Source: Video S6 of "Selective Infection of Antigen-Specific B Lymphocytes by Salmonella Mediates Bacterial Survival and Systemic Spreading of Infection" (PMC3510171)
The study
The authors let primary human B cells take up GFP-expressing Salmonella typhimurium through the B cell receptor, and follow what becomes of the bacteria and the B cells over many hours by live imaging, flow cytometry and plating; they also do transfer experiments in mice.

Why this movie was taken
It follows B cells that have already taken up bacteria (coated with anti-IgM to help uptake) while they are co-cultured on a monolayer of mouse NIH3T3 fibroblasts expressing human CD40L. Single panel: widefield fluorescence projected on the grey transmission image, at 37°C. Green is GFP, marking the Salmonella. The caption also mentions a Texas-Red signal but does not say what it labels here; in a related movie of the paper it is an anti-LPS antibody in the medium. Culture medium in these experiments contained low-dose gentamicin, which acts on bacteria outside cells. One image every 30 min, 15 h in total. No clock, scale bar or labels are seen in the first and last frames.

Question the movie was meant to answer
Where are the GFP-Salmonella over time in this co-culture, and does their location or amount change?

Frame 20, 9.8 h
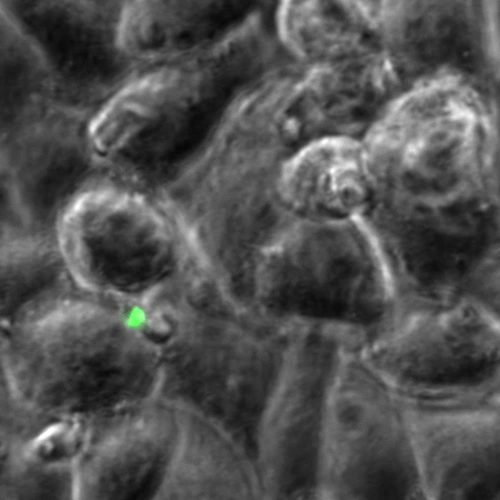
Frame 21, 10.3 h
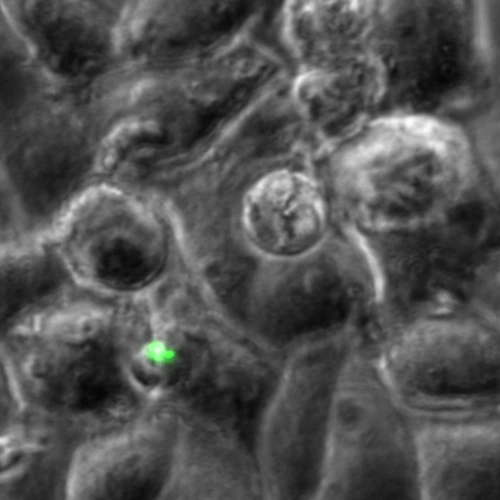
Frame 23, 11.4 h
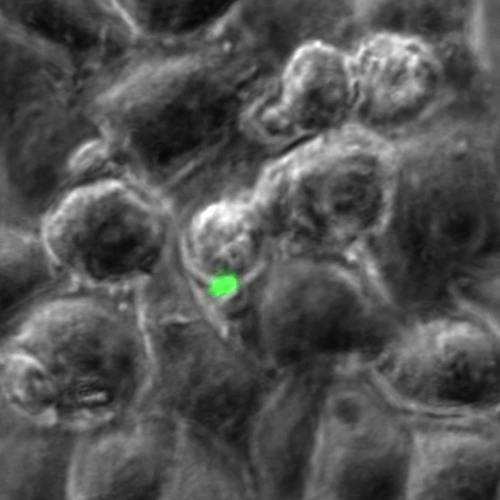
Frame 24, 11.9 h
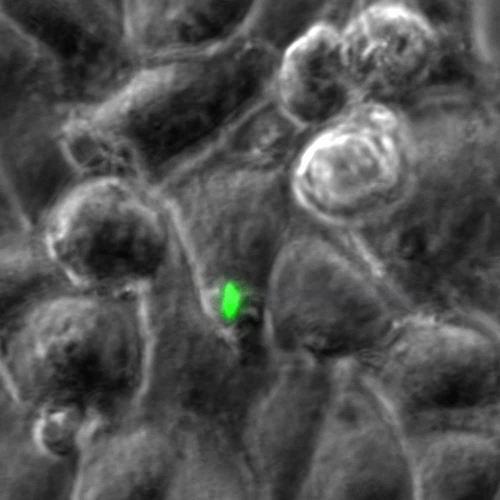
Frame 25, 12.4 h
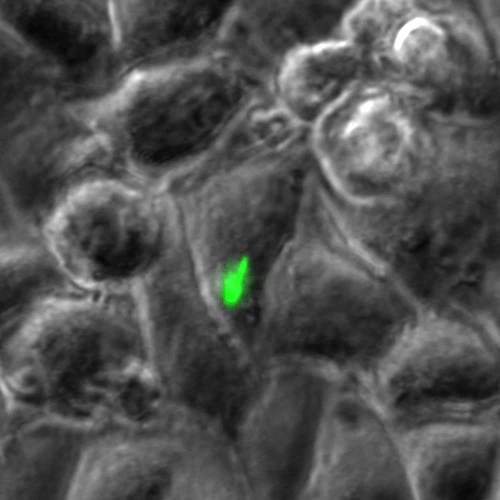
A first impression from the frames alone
Salmonella growth may begin before the B cell carrier is lost. Seen: GFP area shows no upward trend for about five hours (5.7-10.3 h), then rises in successive images from 10.9-11.4 h. At 11.4 h a small rounded body still lies by the patch, and at 11.9 h granular material remains. Only at 12.4 h is no carrier evident. The order therefore puts the first rise at or before carrier loss, rather than clearly after the bacteria are alone over the fibroblast. The patch was already two-lobed at 8.3, 9.3 and 10.3 h, so probably a few bacteria were held without net growth. Inference: the carrier may restrain Salmonella until it fails, and escape from that control may start inside a dying B cell. Alternatives are an early unseen transfer into the fibroblast, balanced growth and killing beforehand, or tilt and focus adding area to the first step. It is a single event.

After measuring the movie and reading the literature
Salmonella regrowth starts around transfer to a fibroblast
In one filmed event, a small group of Salmonella carried by a human B cell stays about the same size for roughly four to five hours and then starts doubling about hourly near 10.4-11 h, around the time it reaches a fibroblast, and the movie cannot show whether the B cell was still holding it or was dying.

What cannot be tested comes first. This is one event, imaged every 30 min, with no death dye, membrane label, z-stack or entry marker. Whether the B cell was dying, and when the bacteria entered the fibroblast, are untested.

What is seen is a plateau and a rise. GFP area is flat from 5.7 to 9.8 h (419±51 px) and reaches about 3200 px by 14 h. A flat-then-exponential fit turns at 10.65 h (95% 10.35-11.0 h), with an apparent doubling of 1.1 h. The first frame is soft because the overlay clips on bright grey: capped at 80, frames 21 and 22 stay inside the earlier range and frame 23 (11.4 h) is the first above it, but uncapped or capped at 100, frame 22 already exceeds it.

The claimed order, growth at or before carrier loss, is not resolved. The obvious round body at 11.4 h is a larger passing cell. A faint granular body beside the patch in frames 22-24 may be the B cell. Invisibility is not loss: in Video S4 the carrier cannot be seen in frame 8 and is seen again later.

Being near a B cell is also not being inside it. By eye-placed outlines, 64-99% of the patch lies outside the B cell in 4 of 4 frames at 8.3-9.8 h. Against this, only 5% lies outside at 10.3 h, the last frame before the fitted turn. Fig. 5C draws the same displacement and then the patch in an outlined fibroblast, and the text says excreted bacteria first stay attached.

The other co-culture movies help only partly. 0 of 2 (S4, S5) show sustained multi-fold growth while the carrier stays attached, but both show modest GFP increases, and neither contains a handover. In S3, 1 of 1, Salmonella grew in an Edelfosine-treated B cell: a small step at 3.5-4.5 h, near plateau, then strong growth at 11.5-12 h. So growth in a dying B cell is possible, and already in the source paper; it is simply not shown here.

I favour the authors' sequence for this event at about 60%, and growth restarting while the B cell was still in contact at about 20%. The nearest paper opened is the source itself; PMC12130668 shows non-replicating Salmonella in mouse B cells and PMC5319838 growth of M. tuberculosis after macrophage death. What remains new is a growth curve for one event.

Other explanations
1. Growth begins inside a dying or failing B cell (about 15%). FOR: S3, 1 of 1, growth in an Edelfosine-treated B cell; frame 21 overlap; possible B cell body by the patch in frames 22-24. AGAINST: mostly outside outline in frames 17-20; Fig. 3D reports viability unaffected in the population, which does not speak for this cell. In S3 integrated GFP is 3-6 thousand at 0-3.5 h, 8-13 thousand at 4-11 h and 74 thousand at 12 h: the early step fits the authors' 2 h apoptosis, the large growth is much later. Death in S6: untested.
2. Growth at the B cell-fibroblast junction or fibroblast surface before entry (about 12%). FOR: not resolved at 30 min, no entry marker. AGAINST: gentamicin in medium.
3. B cell hidden under, or taken up by, the fibroblast with its bacteria (about 10%). FOR: carriers vanish and return in S4. AGAINST: no evidence of uptake.
4. Focus, tilt or clipping explains the whole rise (about 3%): area rises about 7.5-fold over several hours. It may well explain frames 21-22 alone.

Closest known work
Nearest, opened: PMC3510171 (source). Same: arrest in live B cells, growth in an apoptotic B cell, release then growth in a fibroblast, this very event in Fig. 5C. Left as new: only the measured plateau, break time and doubling for 1 event, and the caveat that onset versus carrier loss is unresolved.
PMC12130668 (opened, selected passages): non-replicating, antibiotic-tolerant Salmonella in mouse splenic B cells, by fluorescence dilution; no handover to another cell in passages read.
PMC5319838 (opened, selected passages): M. tuberculosis held in live macrophages (doubling >100 h), growing after their death (21.2 h); same general idea as the first reader's inference, other pathogen and host.
Not opened, search listings only: PMC5350509 (M. tuberculosis in necrotic macrophages), PMC5097160 (caspase-1/-11 inhibit cytosolic Salmonella before cell death), PMC8115778 (dormant Salmonella in epithelial cells).

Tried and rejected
Secure single-frame onset at 10.3-10.9 h: rejected, result depends on the cap. The 11.4 h round body as the carrier: rejected, a larger passing cell. Timing loss by disappearance: rejected, carriers reappear in S4. My earlier wording that attached external bacteria in S4 and S5 do not grow: narrowed to no sustained multi-fold growth, since both show modest GFP increases, with rising green background seen in S4. S1 trace: unusable, passing bacteria. S3: used as positive control, the measurement detects growth there.

